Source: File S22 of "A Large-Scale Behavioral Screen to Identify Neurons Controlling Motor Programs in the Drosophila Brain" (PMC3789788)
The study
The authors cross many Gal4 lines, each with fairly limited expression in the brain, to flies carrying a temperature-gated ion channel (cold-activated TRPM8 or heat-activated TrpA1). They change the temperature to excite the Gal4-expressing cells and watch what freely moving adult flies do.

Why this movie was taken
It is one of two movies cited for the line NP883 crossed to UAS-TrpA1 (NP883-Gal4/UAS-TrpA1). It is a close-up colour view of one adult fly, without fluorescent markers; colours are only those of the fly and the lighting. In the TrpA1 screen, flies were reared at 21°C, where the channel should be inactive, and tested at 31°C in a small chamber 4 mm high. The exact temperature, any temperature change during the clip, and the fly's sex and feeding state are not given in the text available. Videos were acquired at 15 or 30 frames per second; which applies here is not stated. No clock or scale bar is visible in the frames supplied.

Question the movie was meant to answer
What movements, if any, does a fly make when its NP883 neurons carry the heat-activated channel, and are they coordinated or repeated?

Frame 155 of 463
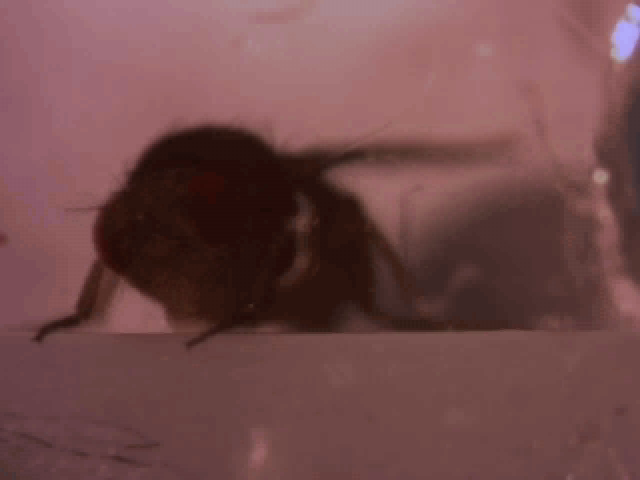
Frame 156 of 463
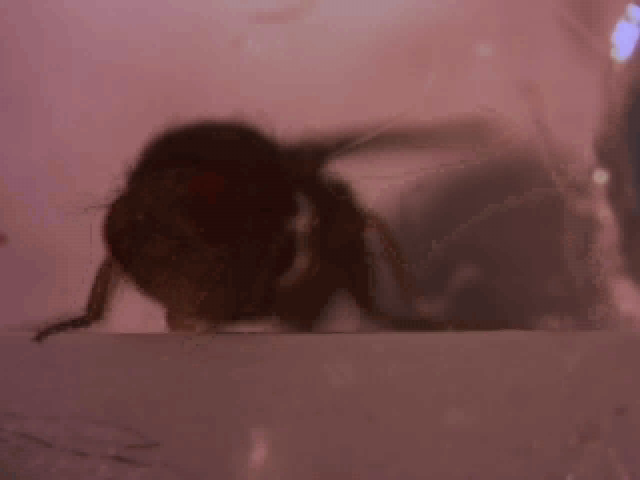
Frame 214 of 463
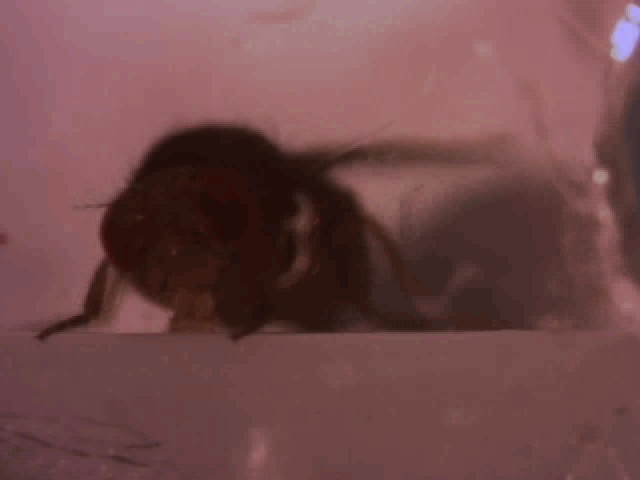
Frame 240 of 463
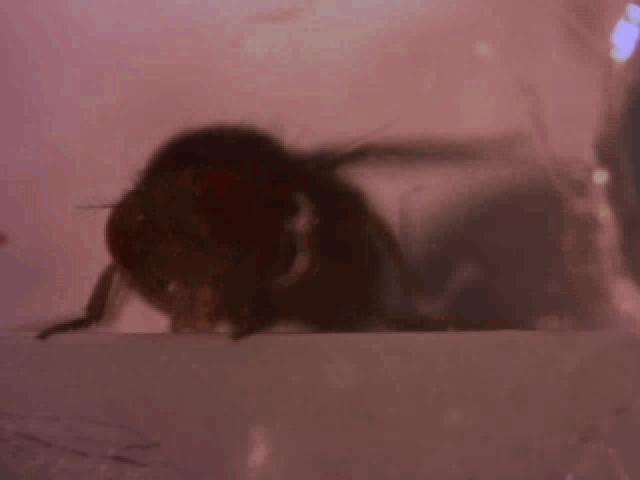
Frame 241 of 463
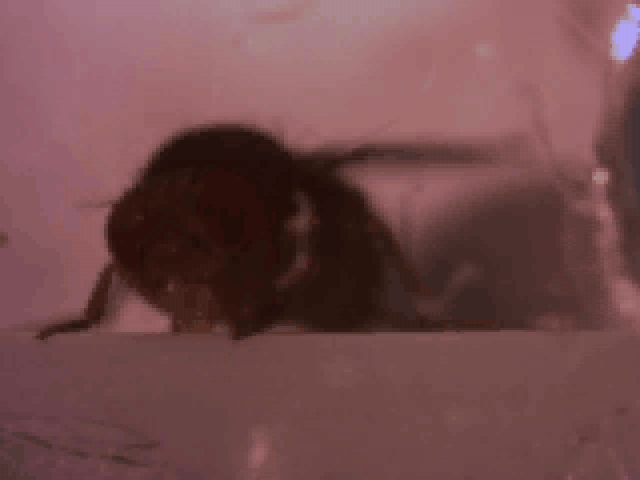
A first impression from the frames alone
The same compound act occurs twice: withdrawal, then loss of foothold about 4 frames later, then a second lift about 10 frames after the first. Seen: the withdrawal at 152 is followed by foothold loss at 156 and another lift at 162. The withdrawal at 290 is followed by foothold loss at 294 and another lift at 300. In both cases the foot comes off near the switch from retraction to re-extension, and the wing and thorax tilt up in the same frame. The notes treat stepping and proboscis cycles as loosely clustered, but the two sequences have nearly the same timing. Inference: the leg may be released at a fixed phase of the proboscis cycle, when the mouthparts carry no load, or one command may recruit both. There are only two cases, and both foothold losses are abrupt one-frame jumps, so dropped frames could distort the timing. Later in the first bout (172-173), the foot already appears to be swinging as the proboscis lifts, so the order is not fixed.

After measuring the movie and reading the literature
Fly's mouthpart lift and foot slip, twice
In one heat-activated fly, the forefoot twice lost its grip four frames after the mouthparts lifted, but 8 of its 11 mouthpart lifts had no such foot loss and 2 of its 5 foot losses came at other times, so a fixed combined act is not shown.

The movie shows one fly whose NP883 neurons carry a heat-activated channel, standing with its mouthparts on the floor and repeatedly withdrawing them. The first reader saw one compound act twice: withdrawal, loss of the near forefoot's grip four frames later, and another withdrawal ten frames after the first.

The limits first. There is no close-up control, no second resolved NP883 fly, no timestamps, and only five foot losses.

The events are there. The proboscis lifts at 152 and 162 with the foot gone at 156, and at 290 and 300 with the foot gone at 294. Large jumps every 24 frames are probably codec key frames; neither foot loss falls on one, though the 290 lift follows one by a frame. The floor is still and the foot lands elsewhere, so the movements are real. The tilt is not specific: the thorax rises at 11 of 11 lifts, and the wing rise at 294 is small.

A fixed phase of leg release is not supported. Only 3 of 11 lifts are followed by foot loss within 2-5 frames. Three of 5 foot losses fall at re-extension; two come six frames later. The doublet at 385 and 393 repeats the paired lift with the foot planted. Over the whole movie the association looks unusual (p = 0.015 for lag, 0.006 for re-extension), but both behaviours occur in bouts, and within bouts it is not clear (0.28 and 0.13). When I planted 4 of 5 locked losses, the 2-5-frame test gave only 0.065, so a loose coupling cannot be excluded; a strict lag would have been found.

The foot losses may be of two kinds. At 156, 164-165 and 294 the other-foreleg and mid-leg regions also change strongly, as in a posture shift. At 169-172 and 181-183 they change much less, and the reach and return at 172-173 looks like tapping. The other-foreleg region also moves at most lifts, so this split is suggestive only. The authors report foreleg tapping in this line and separated it from feeding in mosaics. The cause is untested.

I favour clustering of proboscis cycling, posture shifts and possibly tapping in restless bouts, about 65%. The paper reports proboscis cycling and tapping but not their relative timing; figures 1-5 and S1 do not show this line. Flood et al. 2013 could not be opened, and searches found no report of steps locked to proboscis phase. What is left as new is a timing description in one fly: low interest.

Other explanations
1. Fixed phase of leg release in the proboscis cycle, about 10%. For: 3 of 5 losses within a frame of re-extension, two with identical lags. Against: 2 of 5 off-phase, 8 of 11 lifts without loss, no clear excess within bouts. A loose bias is a separate, weaker claim, not excluded (see novel case).
2. Foreleg tapping known for this line, run independently by other cells: about 35% for at least some of the foot losses; compatible with the main explanation. For: the paper reports tapping in NP883>TrpA1 and its separation from feeding in mosaics; the 169 and 181 losses show little motion in the other regions; at 172 the foot reaches to x 198 and is back at 224 by 173. Against: 3 of 5 losses move more of the body; the passages read do not describe the tapping's form and the SI lists no movie of it.
3. Mechanical unloading: the body rises as the proboscis withdraws and the foot slips. About 20%, may contribute. For: thorax rises at 11 of 11 lifts. Against: equal or larger rises at 385 (9.4 px), 173 (9.4) and 323 (7.1) have no foot loss in the next 2-5 frames.
4. One command recruiting both leg and mouth, about 5%. For: clustering. Against: most lifts have no foot loss, and mosaics separated tapping and feeding.
5. Dropped frames or codec making the lags match, about 5%. For: key-frame pulse at 289, ghosted edges at 156 and 294-295. Against: both foot losses are off the series and the foot lands elsewhere afterwards.

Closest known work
Nearest opened: PMC3789788 (source; keyword passages). Same: line, movie, repeated proboscis cycling and foreleg tapping. Differs: no relative timing; the two behaviours are attributed to different cells. Left as new: only a description of the timing in one fly.
PMC7316511 (passages): proboscis reaching guided by leg contact; Fdg seen in NP883; no leg-release phase in the passages read.
PMC5315463 (passages): sugar on a foreleg triggers an ordered proboscis sequence in immobilised flies; no stepping in the passages read.
Flood et al. 2013 (cited by the source): the id I tried, from memory (PMC3727048), was not in the open collection, so not read; it may describe the tapping.
Searches for leg-proboscis timing found no such report in open-access titles and abstracts.

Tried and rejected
Fixed 4-frame lag: holds for 2 of 5 losses and 2 of 11 lifts. Tilt as a specific part of the act: thorax rises at 11 of 11 lifts. Key-frame artefact: 156 and 294 are off the series. Camera jolt: floor unchanged at 156 and 294. Posture shift as the cause of all foot losses: fails for 169 and 181. Replication in S21: unresolved. Control: S1 only, low power.
Limits: event times for the permutations were listed by hand from the traces; windows were chosen after seeing the data; the planted-lock check shows low power in the 2-5-frame window.

